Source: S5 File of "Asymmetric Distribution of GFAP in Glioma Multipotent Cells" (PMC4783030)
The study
The authors use mGb4, a clonal multipotent cell line derived from a human glioblastoma, and examine GFAP during mitosis by immunofluorescence in fixed cells and by time-lapse confocal microscopy in living cells.

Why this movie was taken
It is one of several live recordings made to follow GFAP through division without relying on antibody staining. mGb4 cells were co-transfected with human GFAP fused to EGFP (green, reports the GFAP fusion protein) and H2B-mCherry (red, marks nuclei and chromosomes); unfused EGFP served as the control in a separate movie. The exact GFAP construct in this file is not stated; the related figure uses GFAP alpha-EGFP. Cells grow on glass coated with poly-D-lysine/laminin at 37°C and 5% CO2. Single panel; each frame is a projection of a confocal z-stack (0.5–1 µm steps, 40x oil objective). The printed clock runs from 0 to about 1 h 30 min. Scale bar 10 µm.

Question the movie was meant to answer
Where is GFAP-EGFP in a cell as it divides, and how is it shared between the two daughter cells?

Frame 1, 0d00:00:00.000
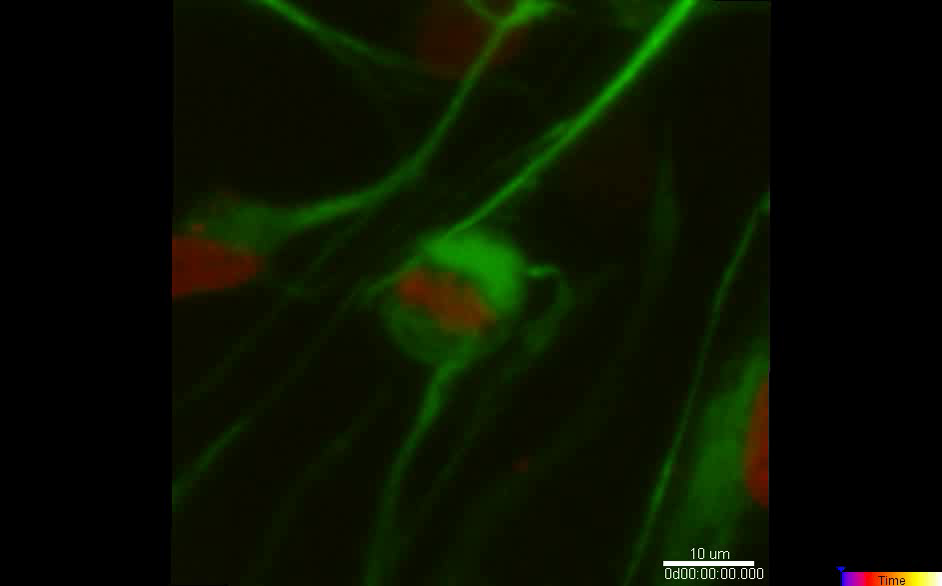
A human glioblastoma cell is in mitosis, apparently at metaphase, with most of its GFAP already on one side of the chromosomes. H2B-mCherry shows the chromosomes compacted into a plate about 10 µm long across a rounded body. GFAP-EGFP forms a dense crescent over one face of the plate and only a weak haze over the other.

GFAP is the intermediate filament protein of astrocytes and many gliomas. The interphase neighbours show its usual arrangement, with bundles running along long processes and around smooth, oval nuclei. In other work, Cdk1, Aurora B and Rho-kinase phosphorylate GFAP during division and loosen its filaments, particularly at the cleavage furrow, so that the network can be split. The crescent looks smooth, but this resolution cannot separate packed filaments from disassembled protein.

Thin GFAP-positive processes meet the rounded body. Some probably belong to the dividing cell, retained through rounding, though the projection could overlay neighbours' processes.

The spindle is unlabelled but should lie perpendicular to the plate, placing the crescent toward one pole. If it stays there, one daughter should inherit most of the GFAP; if it disperses before cytokinesis, the shares could even out. Anaphase will test this.

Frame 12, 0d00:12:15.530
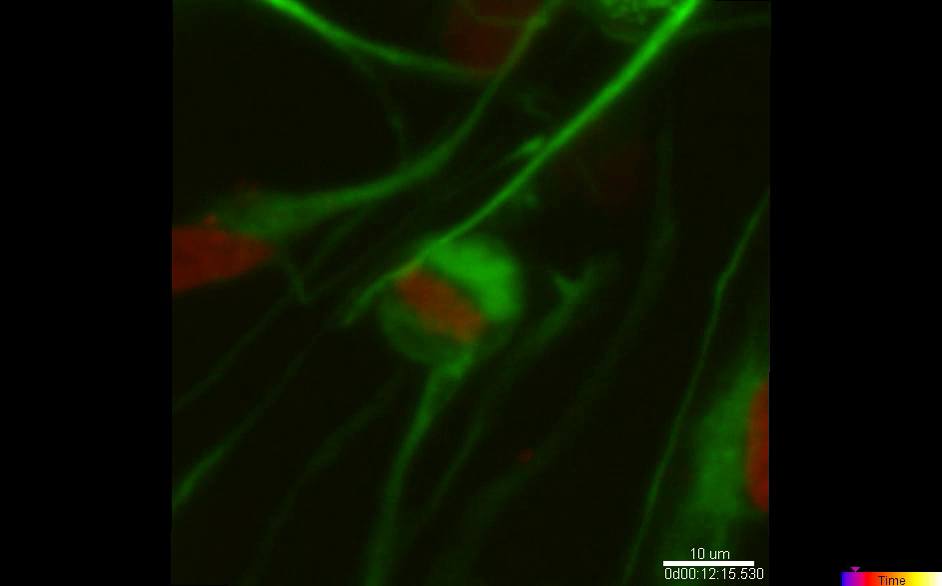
The cell is still in metaphase 12 minutes on, and its GFAP is still on the same side. The H2B-mCherry plate has not split, so the spindle checkpoint may still be holding anaphase back, though the movie does not report it. The GFAP crescent keeps its place and has a sharp edge facing the chromosomes. Freely diffusing protein should even out across a cell this size within minutes, so most of this GFAP is probably held in filaments, large assemblies or a confined compartment rather than as small soluble subunits.

The surroundings are more active. The curled process beside the crescent thins, loses its visible link to the rounded body by about 10 minutes, and pulls back to a forked stub on a neighbouring process. It could be a neighbour's branch letting go or a broken retraction fibre. The bright process on the other flank now reaches farther past the body, which suggests it belongs to a neighbour crossing the cell. The opposite process stays attached.

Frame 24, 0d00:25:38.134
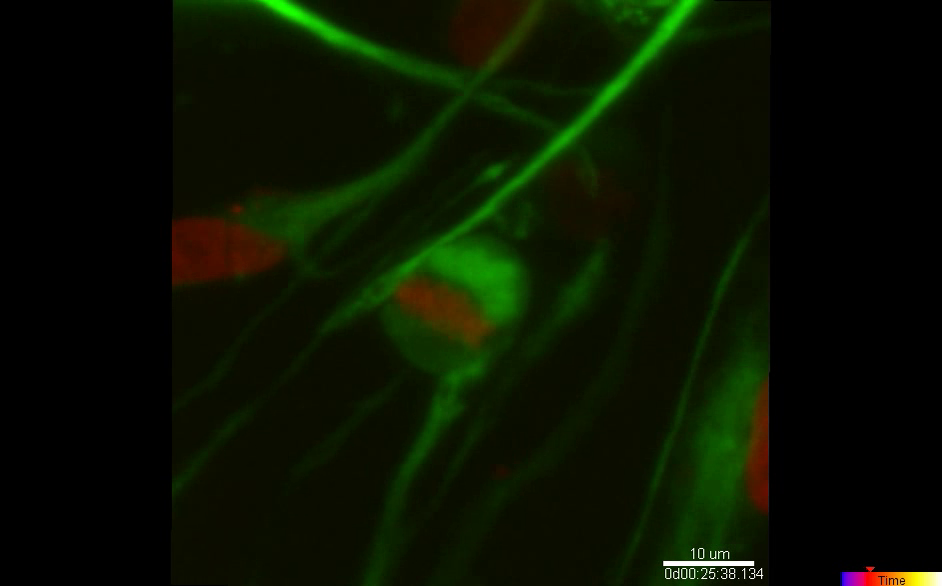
The cell is still in metaphase after 25 minutes, and its GFAP remains confined to one side. The H2B-mCherry plate looks slightly narrower and has turned about ten degrees, with no separation of chromatids. Probably the last chromosomes are settling while the spindle rocks, as is common before anaphase. The GFAP crescent has neither crossed the plate nor visibly refilled the opposite half, which strengthens the case that its protein is held in place. The movie cannot say whether filaments or a barrier hold it.

The neighbours keep remodelling. The bright process on the flank extends farther past the body with a splayed tip, further supporting a neighbour's process crawling by. The forked stub has resolved into a single tapered tip. A small GFAP-rich swelling slides about 4–5 µm alongside the bright process, perhaps the end of a retracting branch. The process at the GFAP-poor side remains attached, though its base now looks knotted, possibly from filaments bunching there.

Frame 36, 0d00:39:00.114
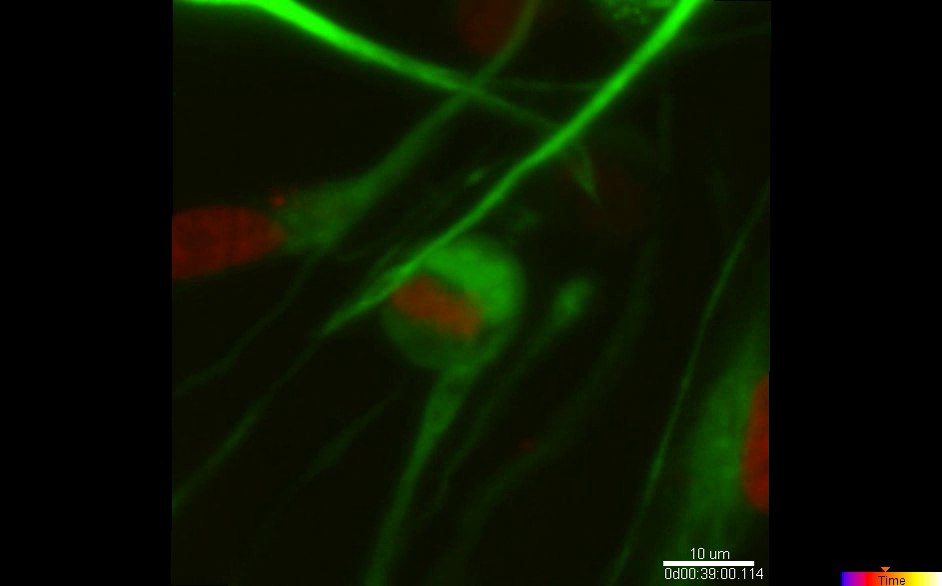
The cell is still in metaphase at 39 minutes, with one H2B-mCherry plate and most of its GFAP still on the same side. Many human cells start anaphase sooner, so a misattached chromosome may be keeping the checkpoint on, or imaging stress may be slowing the cell; neither can be seen here. The GFAP asymmetry has outlasted small plate movements, so it is a stable arrangement, though still untested by chromosome separation.

The knotted base of the process on the GFAP-poor side has smoothed into a cone, and from it a faint GFAP band now runs up the flank of the rounded body to the end of the crescent. Either the process belongs to the dividing cell and its GFAP spans both halves along the cortex, or a neighbour's process lies across the body; the projection leaves both open.

Beside the cell, a neighbour's slender process pulls back about 4 µm and its tip swells into a club. Its filaments are probably being compacted as the membrane retracts faster than they disassemble. The bright process's splayed tip narrows into a tighter bundle as it reaches about 2 µm farther, while the small GFAP-rich swelling shrinks and fades.

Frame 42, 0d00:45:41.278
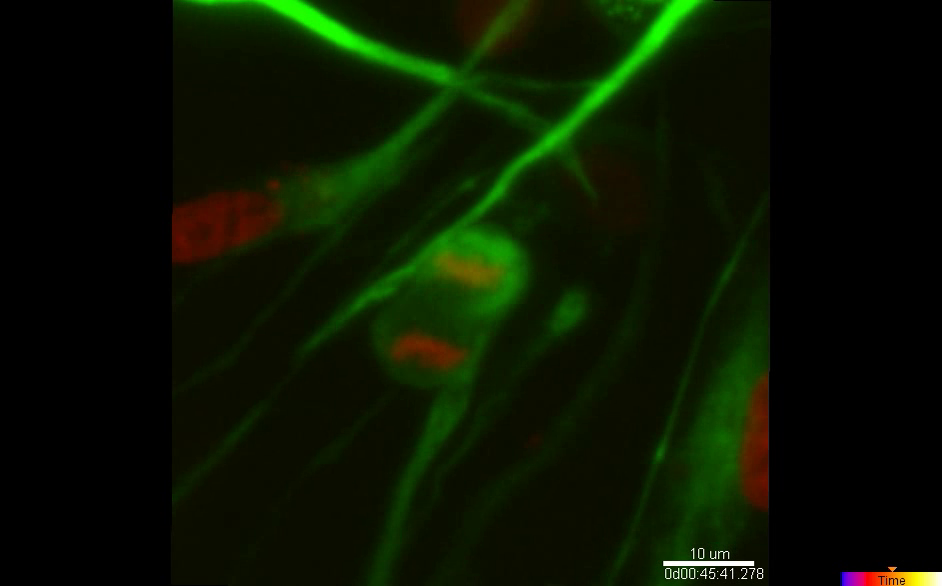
The cell has entered anaphase and is carrying its GFAP asymmetry into the two halves. The checkpoint has evidently been satisfied, so separase should have cut the cohesin joining sister chromatids. H2B-mCherry shows one plate becoming two between 39:00 and about 41:14, already some 4–5 µm apart; separation reaches 7.5 µm by 43:28 and 10 µm by 45:41. No lagging chromosome is visible.

The axis of separation runs through the GFAP crescent, confirming that it sat at one pole. One chromatid set moves into the GFAP-rich cytoplasm, which now surrounds it like a cup, while the other enters the GFAP-poor half that bears the attached process. GFAP has therefore given way around the chromosomes without spreading across the cell, as expected of a loosened, deformable assembly, although its filament state remains unresolved.

The faint GFAP band along the flank persists as the body stretches, running from the attached process past the GFAP-poor half to the GFAP-rich pole. It may therefore come to span the division plane, if it lies in this cell. The body lengthens and its sides begin to indent between the sets, probably early furrowing. An unequal inheritance now looks likely, but the cytoplasm is still continuous. The neighbour's bright process extends about 3 µm farther past the cell.

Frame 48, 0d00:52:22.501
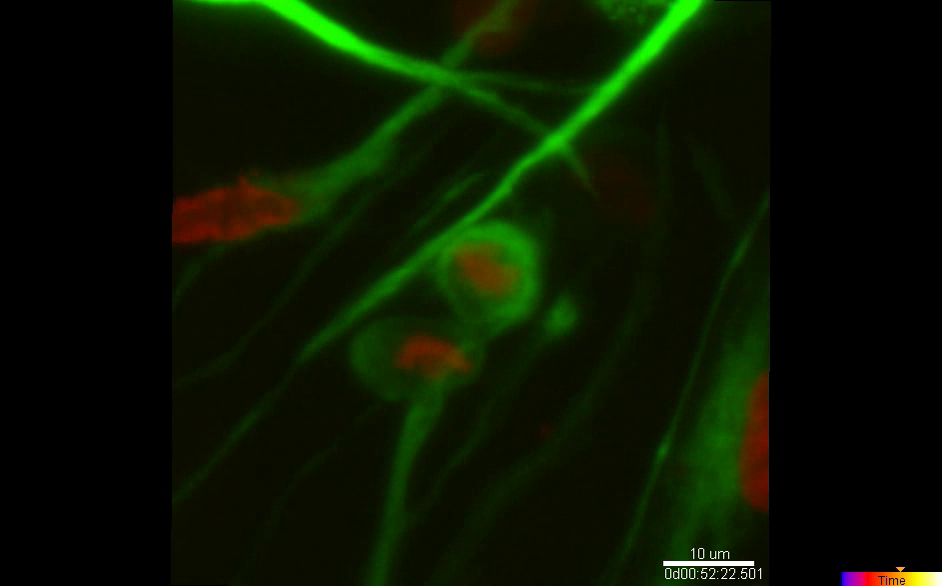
The cell is in cytokinesis and is splitting its GFAP unequally. The furrow, presumably an actomyosin ring set up by RhoA at the spindle midzone, cuts in deeply by about 47:55 and leaves a narrow neck by 50:08. The two lobes round up around chromosome sets now about 11 µm apart. They may still be joined, since abscission usually comes much later.

The furrow closes on the GFAP-poor side of the dense zone, so one daughter keeps most of the GFAP, now wrapped around its chromatin as an uneven shell. The other has a faint haze. As the furrow closes, the flank band becomes a distinct GFAP strand, continuous from the attached process across the GFAP-poor lobe to the neck from about 47:55. It could be a filament bundle caught in the furrow and bridging the daughters, or an overlapping process.

The H2B-mCherry mass in the GFAP-rich daughter tilts and broadens, through rotation, early decondensation or both; its sister stays bar-like.

A neighbour's nucleus changes too. It advances about 2 µm toward its process and narrows, while its H2B-mCherry brightens and turns patchy, so its chromatin is probably beginning to condense; early prophase and early death would both start this way. The GFAP club retracts slightly and shrinks.

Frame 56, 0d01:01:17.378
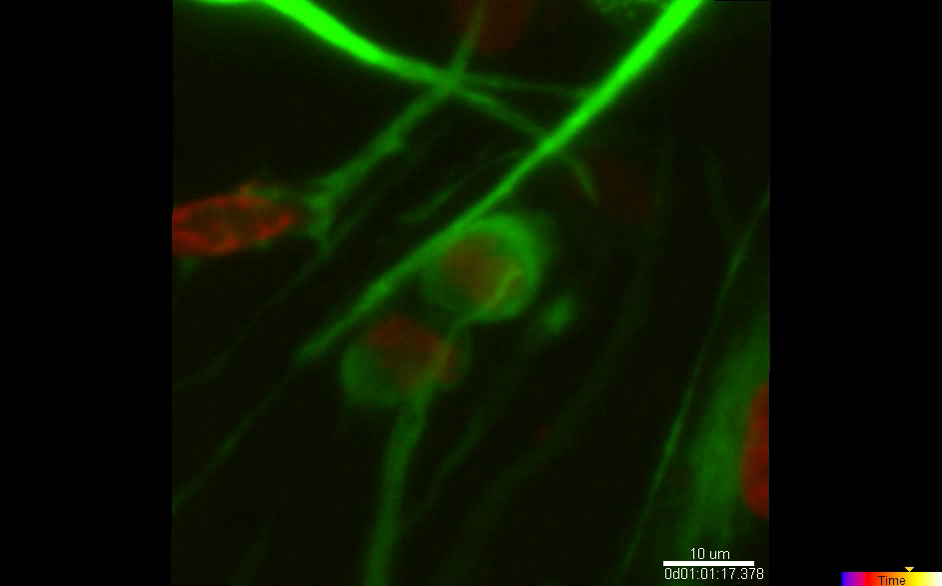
Both daughters are leaving mitosis and rebuilding nuclei, while a GFAP strand still links them. Each compact H2B-mCherry mass swells and dims into a rounder nucleus roughly 8–10 µm across, as expected when Cdk1 activity falls and chromatin decondenses; the nuclear envelope is unlabelled.

The strand already crossing the GFAP-poor lobe gains a continuation in the other daughter. A distinct GFAP bundle appears over the edge of the GFAP-rich daughter's nucleus by about 57 minutes, then sharpens and meets the strand exactly at the neck. That convergence favours a bundle drawn through the furrow, though a neighbour's overlapping process remains possible. Phosphatases may be allowing filaments to reassemble, or a bundle may have persisted and come into view.

The GFAP-poor daughter's outer cytoplasm brightens by about a fifth, so the inequality narrows, but the densest GFAP in its sister is still about twice as bright. Transfer through the bridge, or spreading from its process, could contribute; so could a change in cell shape.

Beside them, a neighbour's chromatin condenses further, gathering along the nuclear edge. Its broad process narrows at the same time and its GFAP collects into a branched junction near the nucleus. Chromatin and filaments are thus changing together, as in prophase or early apoptosis; this is more than simple process retraction.

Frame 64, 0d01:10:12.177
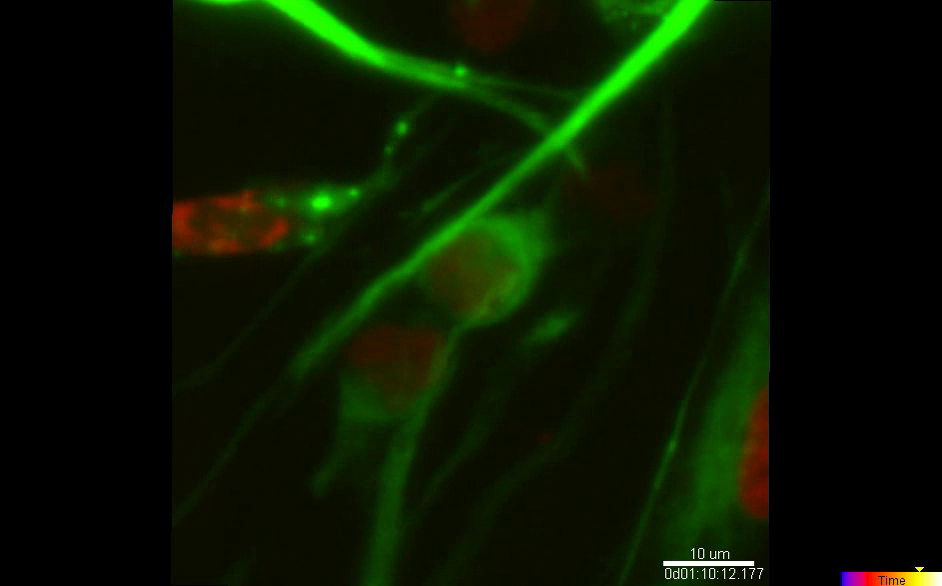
Both daughters are starting to spread again as they enter G1, and the unequal GFAP share persists. The GFAP-poor daughter pushes out a tapered protrusion beside the attached process, clear from about 63 minutes and soon about 8 µm long, probably by actin-driven growth with some GFAP entering behind. Its sister keeps the denser perinuclear shell, which draws into a short point on its outer side. Their H2B-mCherry masses become smoother and more nuclear in outline. The GFAP strand still passes the neck and runs into the process, although its segment over the GFAP-rich nucleus blurs. A small bulge of the GFAP-poor daughter on the strand's far side shrinks, leaving the strand close to that cell's flank; abscission cannot be judged.

A neighbour's GFAP network collapses far faster. Its narrowed process becomes lumpy by about 65 minutes, breaks into a row of beads within a few more, and leaves bright clumps near the nucleus. Meanwhile its H2B-mCherry separates into thick patches along the nuclear edge, around a paler centre. Marginated chromatin and a beading process lean toward apoptosis, with caspase or calpain cutting the filaments, but neither protease is reported here and filament disassembly in prophase is still possible.

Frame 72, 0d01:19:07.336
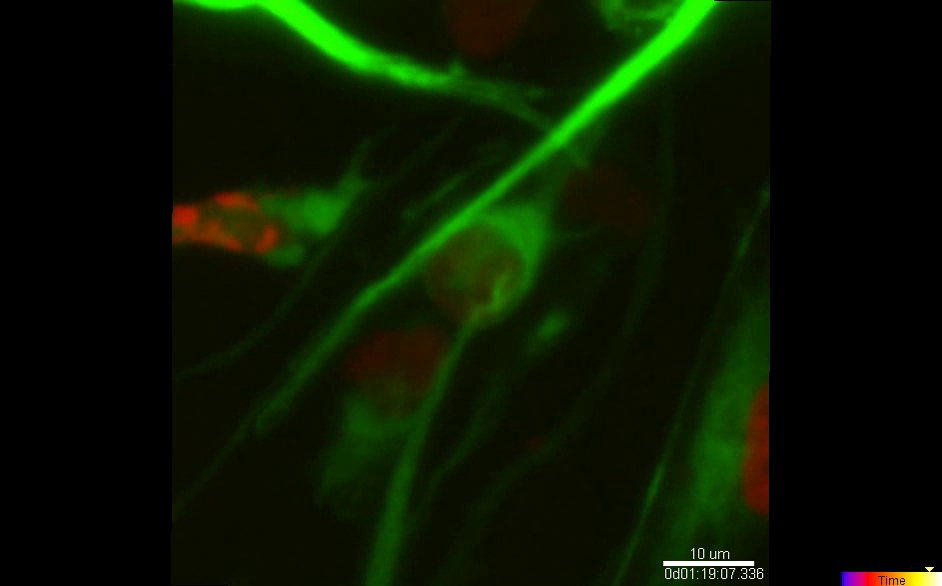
The neighbour whose GFAP had beaded now turns those clumps into a smooth haze, more likely as it dies than as it enters mitosis. The beads mostly vanish by about 14:40 past the hour and the last clump fades over the next few minutes, so the GFAP becomes dispersed or too small to resolve. H2B-mCherry stays in separate dense patches along the nuclear edge and brightens, while the nucleus narrows by roughly a micrometre and the cell fails to round. Chromatin margination in a shrinking nucleus fits apoptosis, with proteolysis releasing GFAP. Mitotic phosphorylation would also disperse filaments, so prophase is not excluded.

The daughters keep spreading with unequal GFAP. The GFAP-rich one draws its shell into a longer outer point and sends out a thin side process, while a curled GFAP bundle sharpens over its nucleus. The GFAP-poor one broadens its tapered protrusion into a wider sheet with diffuse GFAP, and its bulge beyond the strand disappears.

The sharpened bundle joins the strand that skirts the GFAP-poor daughter into the attached process. A faint GFAP arc around that daughter's nucleus also meets the process, so the process may be hers, her sister's through the bridge, or a neighbour's lying across both.

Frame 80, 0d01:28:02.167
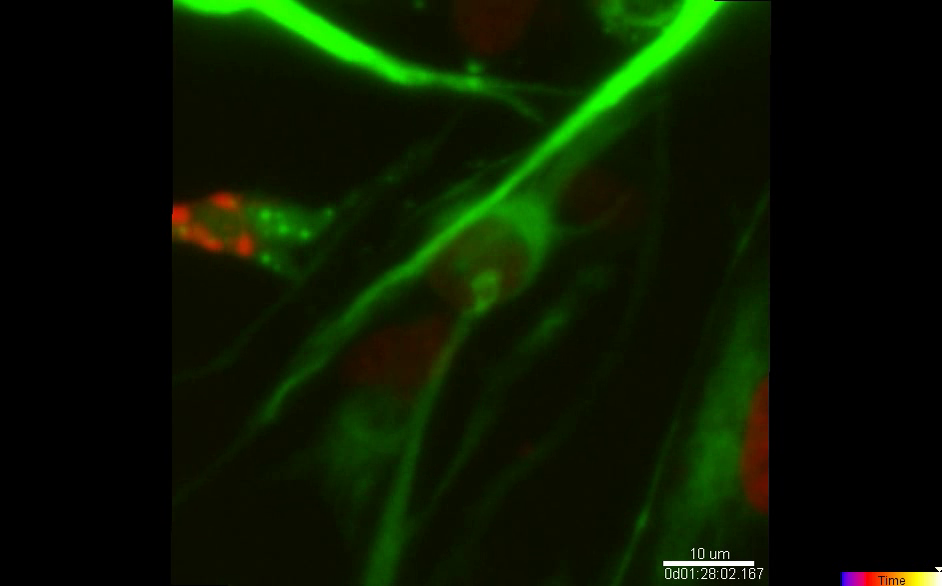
The neighbour that lost its GFAP filaments continues along a course that looks like death. Its smooth GFAP haze condenses into bright puncta between about 24:41 and 26:55 past the hour. H2B-mCherry is concentrated in ever brighter patches around the nuclear edge, the visible nucleus shrinks, the process withers to faint traces, and the visible part of the cell does not round up. In other work caspase-6 cuts GFAP and one fragment makes filaments aggregate (PMC3833455), which with chromatin margination would fit apoptosis, but prophase cannot be excluded without later frames.

The daughters approach the end of the recording still unequal in GFAP. The GFAP-rich one extends its outer point and side process by several micrometres, while the curled bundle over its nucleus closes into a compact loop, still joined to the strand. Slackening or retraction of that strand could coil it, though overlap remains possible. The GFAP-poor daughter's sheet spreads and dims, with faint fibrous texture, perhaps early filament reassembly, and its GFAP arc still curves round the nucleus to meet the attached process.

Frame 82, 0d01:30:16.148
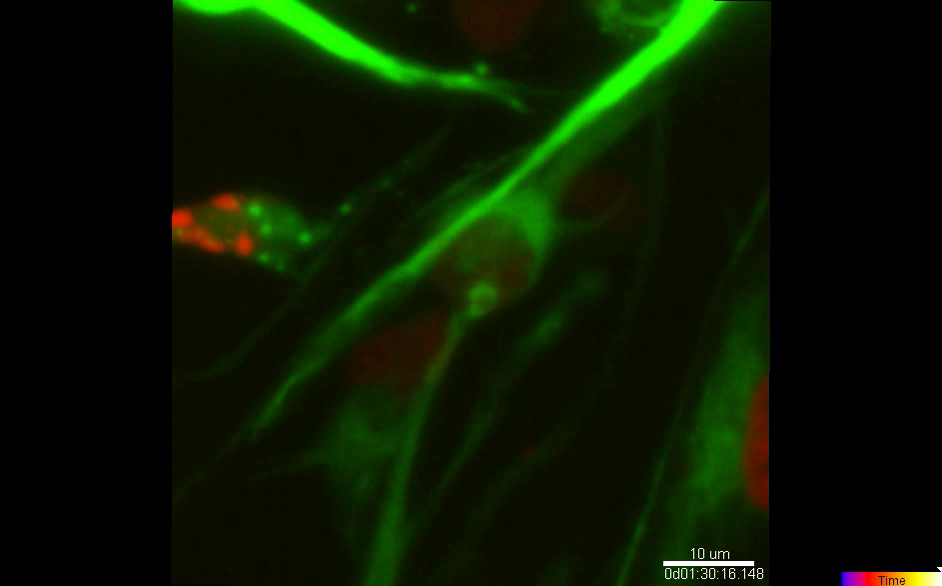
The recording ends about 50 minutes after anaphase began, with the daughters still unequal in GFAP. The GFAP-rich one keeps its dense perinuclear cap, while its sister's GFAP stays mostly diffuse, apart from the arc beside its nucleus, as that cell spreads a faint side extension, in keeping with re-adhesion in early G1. In this one division, GFAP followed the pole it occupied at metaphase, although overlapping processes prevent an exact measure of the shares.

The GFAP loop over the GFAP-rich nucleus contracts into a rounder knot, and its link to the strand dims. A slack bundle may be coiling after tension is lost, or this may be the bulb of a retracting process, like the neighbour's earlier club; abscission remains unproven.

In the neighbour with clumped chromatin, GFAP puncta persist and one appears about 2 µm farther out along the withered process. Its H2B-mCherry patches change little in this short interval, so death remains likelier than prophase, though unproven. The bright neighbouring process advances about 1 µm, while the forked one retracts slightly.

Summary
A human glioblastoma cell holds most of its GFAP at one spindle pole and passes it mainly to the daughter formed there. From 0:00 to at least 0:39, H2B-mCherry shows a metaphase plate with a dense GFAP-EGFP crescent on one side. Freely diffusing protein should even out in that time, so filaments, large assemblies or a barrier probably hold it.

Anaphase begins between 0:39 and about 0:41. One chromatid set enters the GFAP-rich cytoplasm, and by 0:48 a deep furrow separates a GFAP-rich from a GFAP-poor lobe. In other work, mitotic kinases phosphorylate GFAP and loosen its filaments for division; this movie does not report phosphorylation.

Nuclei round up by 1:01 as chromatin decondenses, and both daughters then spread, still unequal at 1:30. A GFAP strand, faint along the cell's flank by 0:39 and running to the neck from 0:48, seems to join them, though it could belong to an overlapping process. Meanwhile, from about 0:50, a neighbour's chromatin condenses along its nuclear edge; its GFAP then beads, becomes diffuse and re-forms as puncta, more likely in death than prophase.

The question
GFAP-EGFP lies mainly in the cytoplasm on one side of the metaphase plate (0:00, 0:39), surrounds the chromatid set moving to that pole in anaphase (0:45), and goes mostly to that daughter (0:52). The sister receives a weaker, diffuse share. The densest GFAP in the rich daughter is about 2.6 times as bright on the display at 0:52, about 2.1 times at 1:01 and 2.3–2.5 times near the end, so the difference narrows briefly but persists.

The movie answers partly. Location and unequal sharing are clear for this one division. Exact shares are not, because projected processes overlap the daughters and abscission cannot be judged. It also cannot show filament state, how the asymmetry arose before recording or how common it is. The study's companion recordings help: unfused EGFP fills a dividing cell evenly, which argues against simple cytoplasmic asymmetry, but another GFAP-EGFP cell shares its signal about equally, so the outcome varies.

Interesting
1. A GFAP strand runs from the attached process along the cell's flank by 0:39, crosses to the neck from 0:48, gains a bundle over the GFAP-rich nucleus from about 0:57, and coils there into a knot by 1:30. It could be a filament bundle bridging the daughters or a retracting process, possibly a neighbour's. Confidence is low. Unprojected z-stacks, a membrane marker and a midbody marker would distinguish these.

2. A neighbour's chromatin clumps at the nuclear edge from about 0:50, before its GFAP turns from bundles to beads, haze and puncta (about 1:05–1:27), and the visible nucleus then shrinks. This could be apoptosis with caspase cleavage of GFAP (PMC3833455 shows caspase-6 can cut it and promote aggregation), or prophase disassembly. Confidence in death is moderate. Longer imaging with a caspase reporter, annexin V and caspase inhibition would test it.

3. The crescent keeps its place through roughly 40 minutes of metaphase, yet yields to moving chromatids. This suggests a retained but deformable GFAP assembly. Confidence is high for persistence, low for mechanism. Photobleaching across the plate, phospho-mutant GFAP and correlative electron microscopy could separate slow exchange from a barrier.

